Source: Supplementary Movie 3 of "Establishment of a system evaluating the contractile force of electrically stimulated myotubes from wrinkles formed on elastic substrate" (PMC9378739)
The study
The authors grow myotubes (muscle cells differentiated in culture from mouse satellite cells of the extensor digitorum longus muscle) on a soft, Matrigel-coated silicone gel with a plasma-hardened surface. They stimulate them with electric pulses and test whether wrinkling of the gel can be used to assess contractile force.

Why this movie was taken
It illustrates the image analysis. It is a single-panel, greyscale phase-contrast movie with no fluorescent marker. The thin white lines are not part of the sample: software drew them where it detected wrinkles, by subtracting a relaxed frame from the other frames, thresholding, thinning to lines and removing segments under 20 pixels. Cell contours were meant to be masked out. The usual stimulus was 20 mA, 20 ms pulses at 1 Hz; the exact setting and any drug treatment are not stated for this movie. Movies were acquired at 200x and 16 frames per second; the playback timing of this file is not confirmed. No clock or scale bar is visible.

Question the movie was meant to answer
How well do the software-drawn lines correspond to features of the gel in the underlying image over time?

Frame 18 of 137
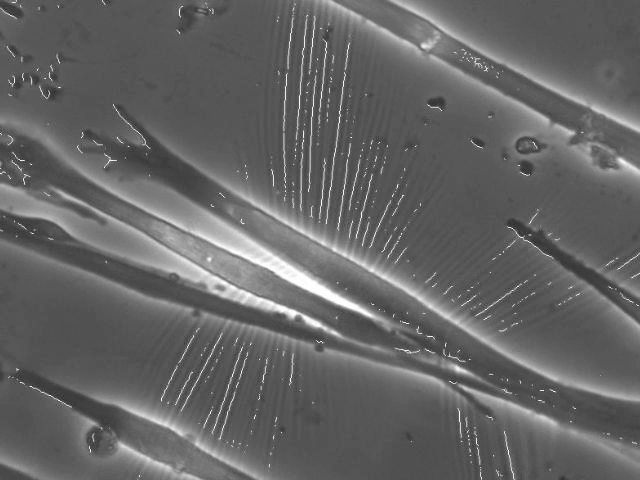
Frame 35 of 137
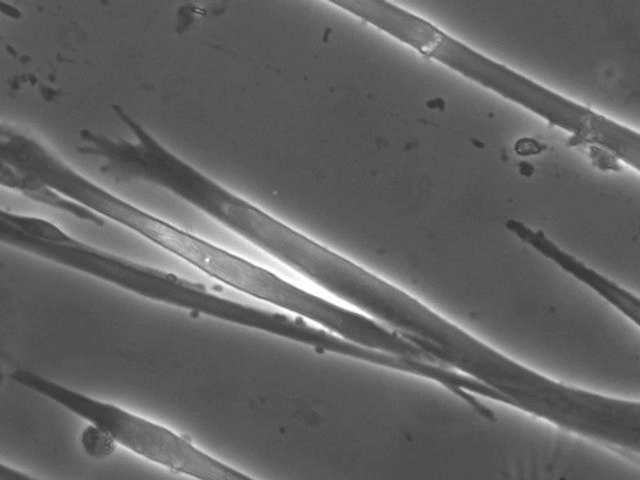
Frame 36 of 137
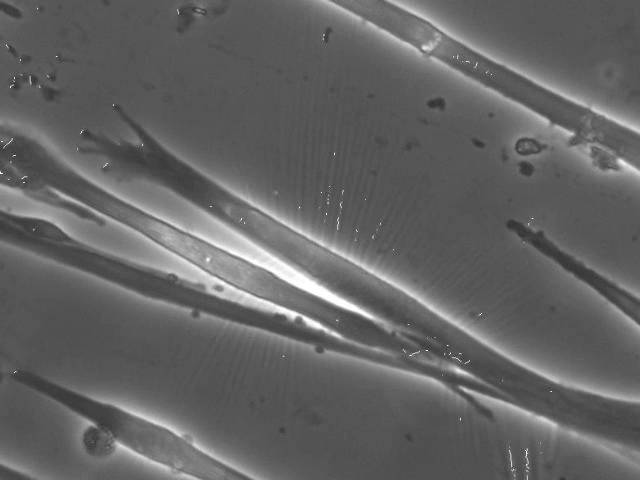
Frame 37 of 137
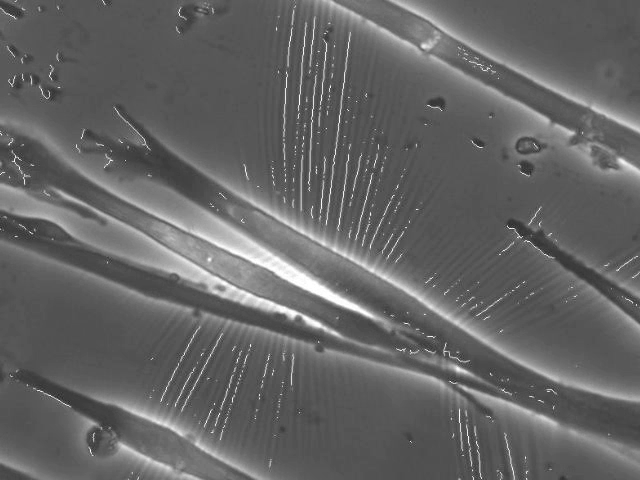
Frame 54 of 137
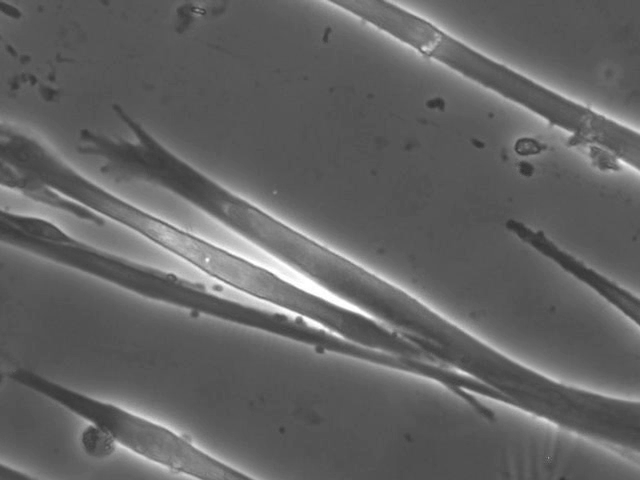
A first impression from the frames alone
The lower-left myotube appears to run its whole twitch late, not just relax slowly. Seen: no ridges are evident beyond this cell at onset (frame 112). They appear with strong contraction (113) and are more fully traced late in the plateau (116-117). In the last twitch their longest traces come at frames 134-135, after the upper fan peaks near 133. The cell is still displaced along its length at 81, 119 and 137, when the bundle's upper-left ends have nearly returned. Late appearance, late peak and late release together suggest a time-shifted or slower twitch. Inference: slower activation, different calcium handling or maturity, or stretch-activated or gel-relayed pull could each cause this. One field pulse would normally activate nearby myotubes almost together (established knowledge), so a lag of a frame or more is worth testing. A higher local buckling threshold explains late ridge appearance but not late displacement.

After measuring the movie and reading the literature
One muscle cell starts on time, relaxes late
When shocked, one cultured muscle cell began to move in the same video frame as the neighbouring bundle's ends but took roughly a tenth of a second longer to let go, so it shows a slow release and not a late twitch, though whether the slowness is its own is untested.

The tests that would settle the cause (calcium in this cell, the bundle silenced, a view of its off-screen part, a second twitch recording) could not be run. What follows is one cell, one recording, six twitches.

A field of cultured mouse myotubes twitches every 19 frames on a gel that wrinkles. The first reader proposed that the lower-left cell runs its whole twitch late. Its release is late; a late start is not seen.

I tracked textured points in this movie and in Supplementary Movie 1, the same recording without drawn lines. That rules out the drawn lines as the cause but adds no second culture.

The cell moves in the same frame as the bundle. At half-rise it trails the bundle's left ends by 0.08-0.19 frame, roughly 4-10 ms. This small lag is consistent, 29 of 30 point-twitch pairs, but overlaps other points on the bundle. It falls to half at 8.0-8.9 frames against 6.5-6.8, a lag of 1.4-2.2 frames, positive in 30 of 30 pairs. Stretching the bundle's curve fits clearly better than shifting it at one of three points and slightly better at two.

The late ridges look like the outer tips of the bundle's own fan. In the first moving frame, contrast fades with distance from the bundle and is just as weak on the near side of the cell; without drawn lines all bands peak together. Against this, the far-side ridges fade about half a frame late, and in the overlay movie their contrast peaks one frame after the lower fan's. So part of the reported lateness is real.

Is the slow release the cell's own? Untested. Seven of 18 other points release equally late: three of 11 on the bundle, two at the right, and two of four gel specks. The other two specks, near the bundle's left end, fall with it. The visible part of the cell hardly shortens in the twitch and shortens by 1.4-1.8 px only at 10-11 frames, which hints at staged relaxation. One bundle segment also shortens late, and the cell leaves the field, so passive carriage remains possible at about 30% against 50% for slow relaxation.

Movie 4, a tetanus in another field, shows unequal release, varying along cells as much as between them.

The paper plots only whole-field wrinkle length and its kinetics. Per-myotube relaxation times and uneven contraction along a cell are already published (PMC10427763). I judge this an ordinary kind of variation in a new setting. A practical inference is that whole-field wrinkle timing can hide differences between points in the field.

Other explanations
1. Passive carriage by off-screen cells or the combined gel field, without slow relaxation of this cell: about 30%. For: 2 of 4 gel specks at 8.5-9.0; the visible part hardly shortens during the twitch. Against: LL moves about 5 px while gelA, between it and the bundle, moves 1.6 px; late shortening.
2. Slow gel recoil: about 8%. For: the same 2 late specks. Against: the other 2 specks are on time; the authors state the silicone is elastic at 1 Hz.
3. True time shift (delayed activation): about 5%. For: a shift improves the unshifted fit, and the half-rise lag, though small, is positive in 29 of 30 pairs. Against: same onset frame; release lag about ten times the rise lag.
4. Drawn-line or tracking artefact of the release: under 5%; it survives overlay-free with correlations of 0.96 or more. Thresholding may add to the apparent late ridge tracing.
5. Stretch-activated or gel-relayed contraction of the whole cell: a few per cent; a start after the bundle is not resolved at this frame rate.

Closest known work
Nearest opened: PMC10427763 (passages): tracks single cultured myotubes by image velocimetry, reports acceleration and relaxation times per myotube, and notes 'heterogeneity of contraction along the muscle cell'. Same: per-cell relaxation times and uneven motion along a cell. Left as new: only a side-by-side case under one pulse on a wrinkling gel, in one cell.
PMC2883552 (passages): time to peak 172 ms, half-relaxation 176 ms for cultured rat myotubes on cantilevers; media-dependent; no neighbours compared.
PMC3534077 (abstract only): about 80% of C2C12 myotubes contract under 1 Hz pulses.
PMC10808998 (abstract only): unequal sarcomere lengths in single myofibrils through activation and deactivation; a distant relative.
PMC9378739: the source paper, whole-field kinetics only.

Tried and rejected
The first tracking script gave no output and was rewritten. Band-pass ridge contrast in the overlay movie was contaminated by the cell's halo in one region (left-below LL); Movie 1 line profiles were used instead, but the a check values that favour a one-frame-late far-side peak are reported. Small patches along LL at x=55, 135, 215 and 235 gave incoherent displacements, some opposite in sign, probably because the edge is straight; shortening claims use only sphere, shoulder, body and bump. LLtip and gelB were dropped for poor tracking (lowest correlation 0.78 and -0.01). A grid map was computed and not analysed. Seven literature searches found no direct report of neighbours with different release times under one pulse; the search sees titles and abstracts only.

